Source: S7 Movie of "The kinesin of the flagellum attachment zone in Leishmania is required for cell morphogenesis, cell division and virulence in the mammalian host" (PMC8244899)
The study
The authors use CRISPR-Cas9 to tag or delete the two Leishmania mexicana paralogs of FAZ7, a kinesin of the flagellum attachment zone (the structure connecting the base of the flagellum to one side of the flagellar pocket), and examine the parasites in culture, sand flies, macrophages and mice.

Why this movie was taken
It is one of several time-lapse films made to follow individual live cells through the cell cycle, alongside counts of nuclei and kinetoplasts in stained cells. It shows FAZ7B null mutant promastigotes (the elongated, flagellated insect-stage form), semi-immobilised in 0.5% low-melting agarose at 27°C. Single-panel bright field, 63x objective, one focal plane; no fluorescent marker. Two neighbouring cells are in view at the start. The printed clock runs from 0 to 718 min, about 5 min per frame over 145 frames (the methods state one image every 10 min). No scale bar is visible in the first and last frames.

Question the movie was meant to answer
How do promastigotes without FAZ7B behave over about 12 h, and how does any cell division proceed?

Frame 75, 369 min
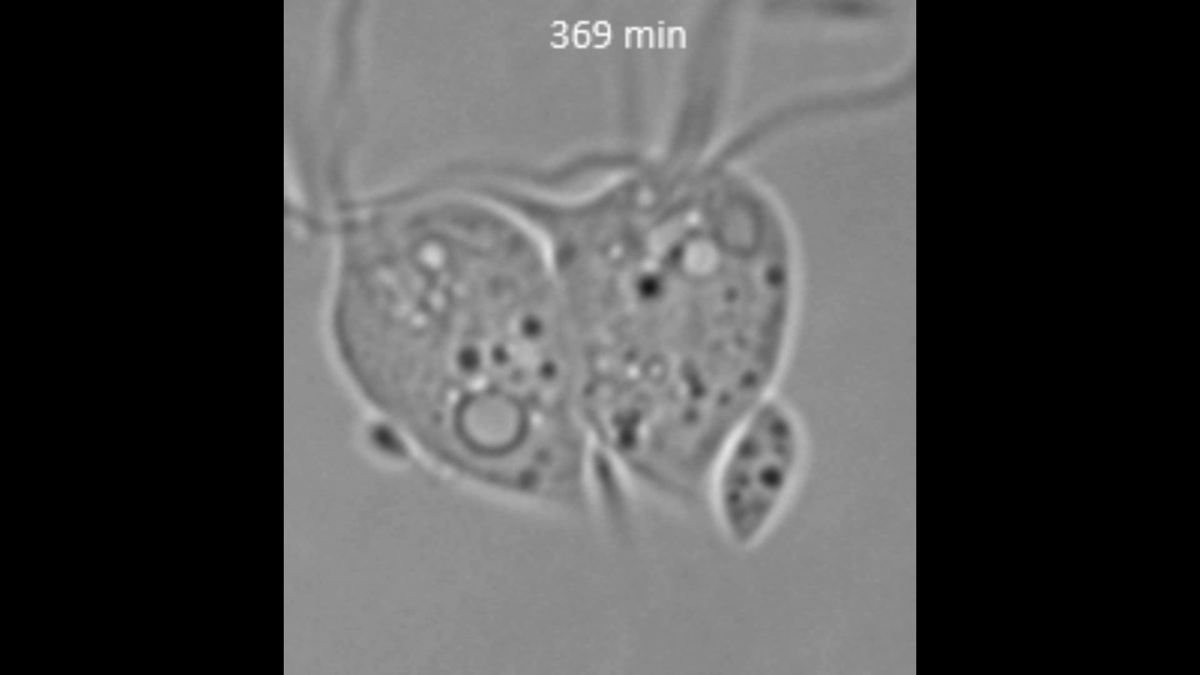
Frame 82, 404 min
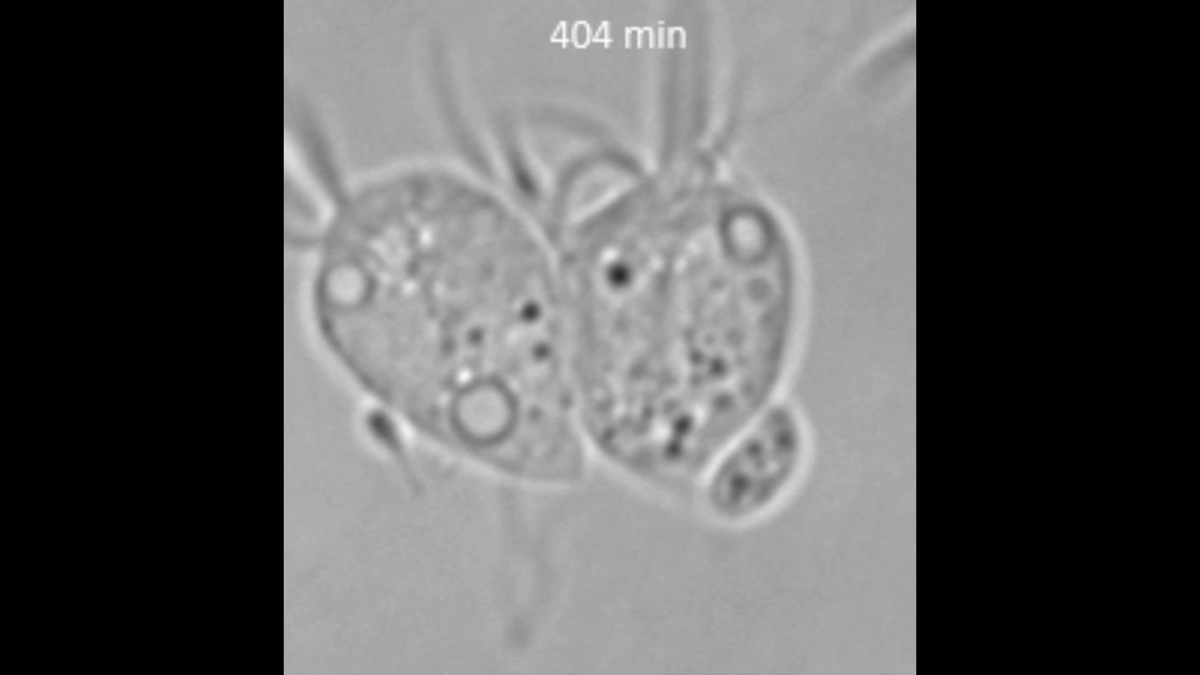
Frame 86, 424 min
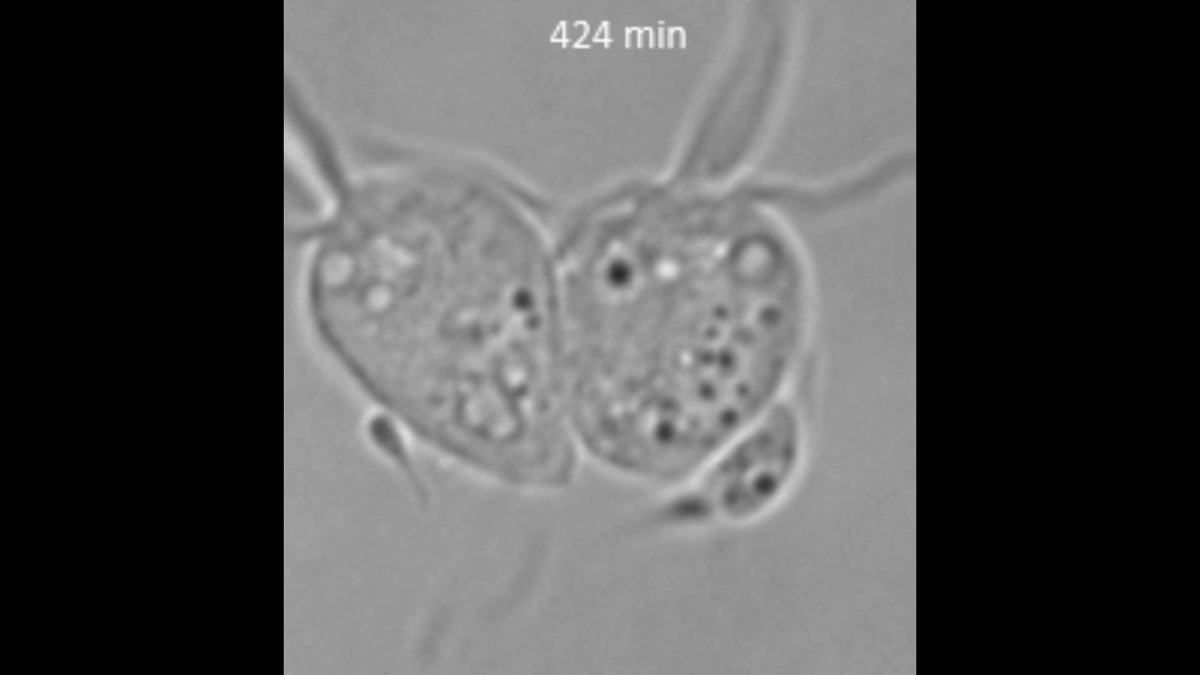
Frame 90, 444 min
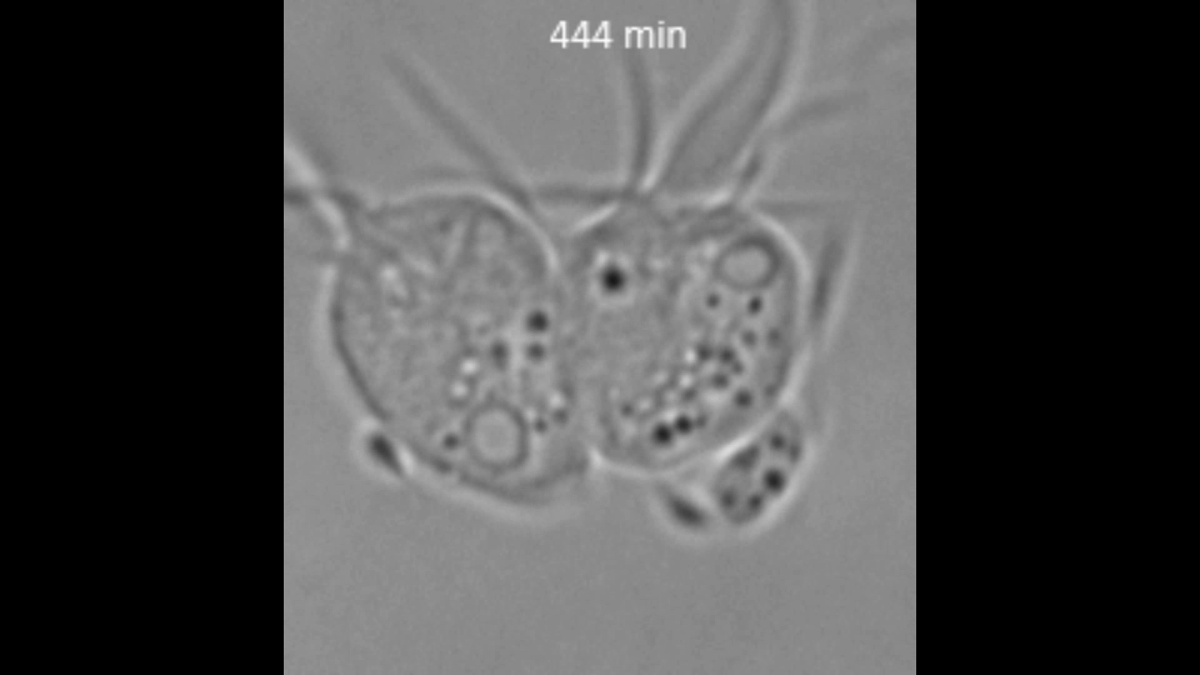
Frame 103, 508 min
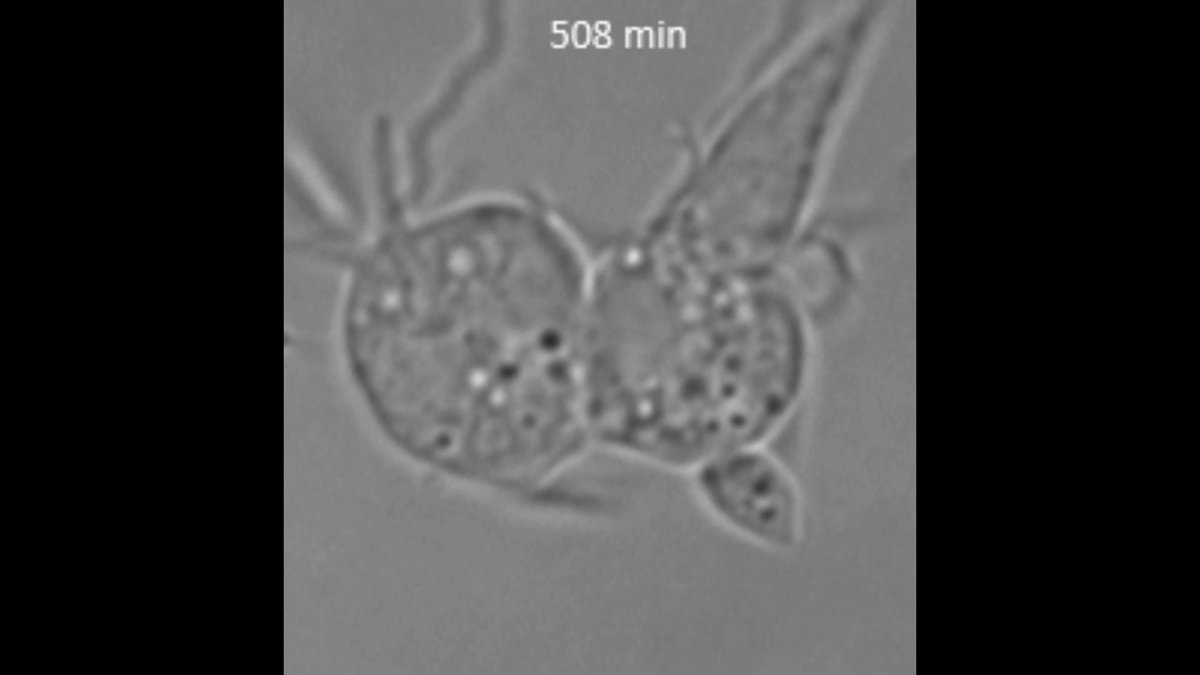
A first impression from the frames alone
A tapered, flagellum-like shaft grows into a cytoplasm-filled lobe between flagellar bases. Seen: parallel-sided shafts stand among the flagella at 369-409 min; two sides enclosing cytoplasm resolve at 424-449 min; the process is a broad cone at 489-508 min and a triangular lobe at 553 min. Its pointed tip faces away from the body and flagella leave near its base. Established: a normal furrow runs from between the flagella toward the posterior, so a daughter's posterior tip does not usually project from the flagellar end. Inference: this may be a daughter with inverted polarity, a posterior drawn out between flagellar bases, or a cytoplasmic expansion along the flagellar attachment region when the attachment zone is disturbed. A pre-existing slender daughter rotating into focus would look similar. A second spike at about 558-593 min follows a comparable course, so it may be a repeated behaviour.

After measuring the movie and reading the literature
Thin rod swells into a cell-body lobe
In one abnormally dividing cluster of Leishmania cells lacking the kinesin FAZ7B, a rod as thin as a flagellum grew from the flagellar end, widened about threefold over four hours and became a pointed, cytoplasm-filled lobe, and a second rod then took a similar course.

What is missing comes first. No parental film, marker or second focal plane is supplied, so neither the nature of the rod nor a role of FAZ7B can be tested. The finding is 2 rods in 1 cluster, in 1 of 3 films of null cells; S5 and S6, viewed every third frame, show none.

A normal promastigote is cut from between its flagellar pockets back toward its tapered end, leaving daughters joined tail to tail. Here, at 239-249 min, stubs stand beside a waving flagellum, and one elongates steadily. It is out of plane at 264 min, but a shaft stands at the same base in all frames viewed from 269 to 359 min, bending at times. At 279 min it is 42 px wide, like isolated flagella (38-43 px). It reaches about 61 px at 359 min, 80 at 424, 95 at 489 and 111 at 508 min. Early widening may include blur; after 424 min the edges are sharp and their spacing still doubles. It becomes a cone, then a pointed lobe at 528-553 min, gains granules, and rounds off by 563-573 min.

A second rod goes from 48 px at 558 min to 119 px at 623 min and also ends as a pointed lobe.

Several results weaken the picture. Automatic widths were smaller than my hand-chosen ones in five rod frames, and one 444 min reading of mine was wrong because a flagellum crossed there. Rough outlines show the body shrinking as the lobe grows until 508 min, but the total then falls, so flow of cytoplasm is inferred. The second lobe shows a boundary at its base and a flagellum-like line at its tip.

The first reader's observation is therefore confirmed, and starts earlier than stated. His explanation is only partly supported. A finished daughter turning into view fits poorly with the thin rod hours before. Between a new body end growing from the front of the cell and a flagellum that swells or is overrun by cell body, I lean slightly to the first, about 0.40 to 0.35; the FAZ2-null finger along the flagellum and the extended ClpGM6 here favour the second.

The source reports the broader 'monster' class and its fragmentation, with an end-point still, but in the text and figures read does not describe this step. The nearest opened paper is the FAZ2 null study. What remains new is the live rod-to-lobe sequence. It merits repeats in three dimensions, with parental controls, before any mechanism is claimed.

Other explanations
1. Swollen flagellum, or cell body spreading along a flagellum (about 0.35).
For: starts with flagellar width, elongates beside another flagellum, bends; a dark line inside the body points toward the flagellar bases at 269 min, as a flagellum in its pocket might; a flagellum-like line lies at the tip of the second lobe at 613 min. The source shows ClpGM6 extended along the flagellum in the null; FAZ2-null cells extend a finger of cell body along the flagellum.
Against: no wave seen; no flagellum visible at the first tip at 528-553 min; final size. An axoneme cannot be excluded.

2. Finished slender daughter turning into focus (about 0.12).
For: one plane, blurred shaft before about 414 min, rolling cluster, frame missing at 264 min; a boundary at the base of the second lobe.
Against: thin in-focus rod at the same base from 279 min, widening after edges are sharp, second case.

3. Degenerative bleb or vesicle (about 0.10).
For: the source calls this class catastrophic, with vesiculation and fragmentation.
Against: tapered and pointed for hours; rounding only from 563 min.

4. Splice, drift or display artefact (about 0.03): isolated flagella keep 38-43 px.

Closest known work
Nearest, passages read: PMC7608989, Leishmania FAZ2 null. Same: attachment-zone loss extends the anterior cell tip along the flagellum. Differs: a small finger without subpellicular microtubules, leading to flagellum-to-flagellum bridges. Left as new: the live sequence of a flagellum-thin rod becoming a cell-sized pointed lobe, seen twice in one cluster.
PMC10953051 (passages read): deletion screen of attachment-zone proteins; same tip-extension explanation, no such sequence in those passages.
PMC10927142 (passages read): normal division, furrow from between the flagellar pockets to the posterior, daughters tail to tail; opposite geometry.
PMC8244899 (source, passages and captions read): reports the monster class, not this step.
PMC4159584, PMC5358337, PMC10863849, PMC6442623, PMC5957336 (search openings only): not opened, not tested further.

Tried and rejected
Defocus as the whole explanation: rejected by sharp-edge widening after 424 min; early widths may be inflated. My first 444 min width (104 px) was inflated by a crossing flagellum and is corrected to 76. Fully automatic widths: fail where interior texture or neighbours give maxima (4 first-rod frames, 1 second-rod frame, 1 control). Area conservation as proof of flow: dropped, since the sum falls at 528 min. Repeat in S5 or S6: not found; the middle body in S6 near 623-633 min projects away from the flagella. Third case on the left-hand cell: a bright bar stays in place after the cell withdraws, perhaps a track in the agarose; never seen to widen, not counted. Micrometre scale: the S6 Fig caption gives no bar length.

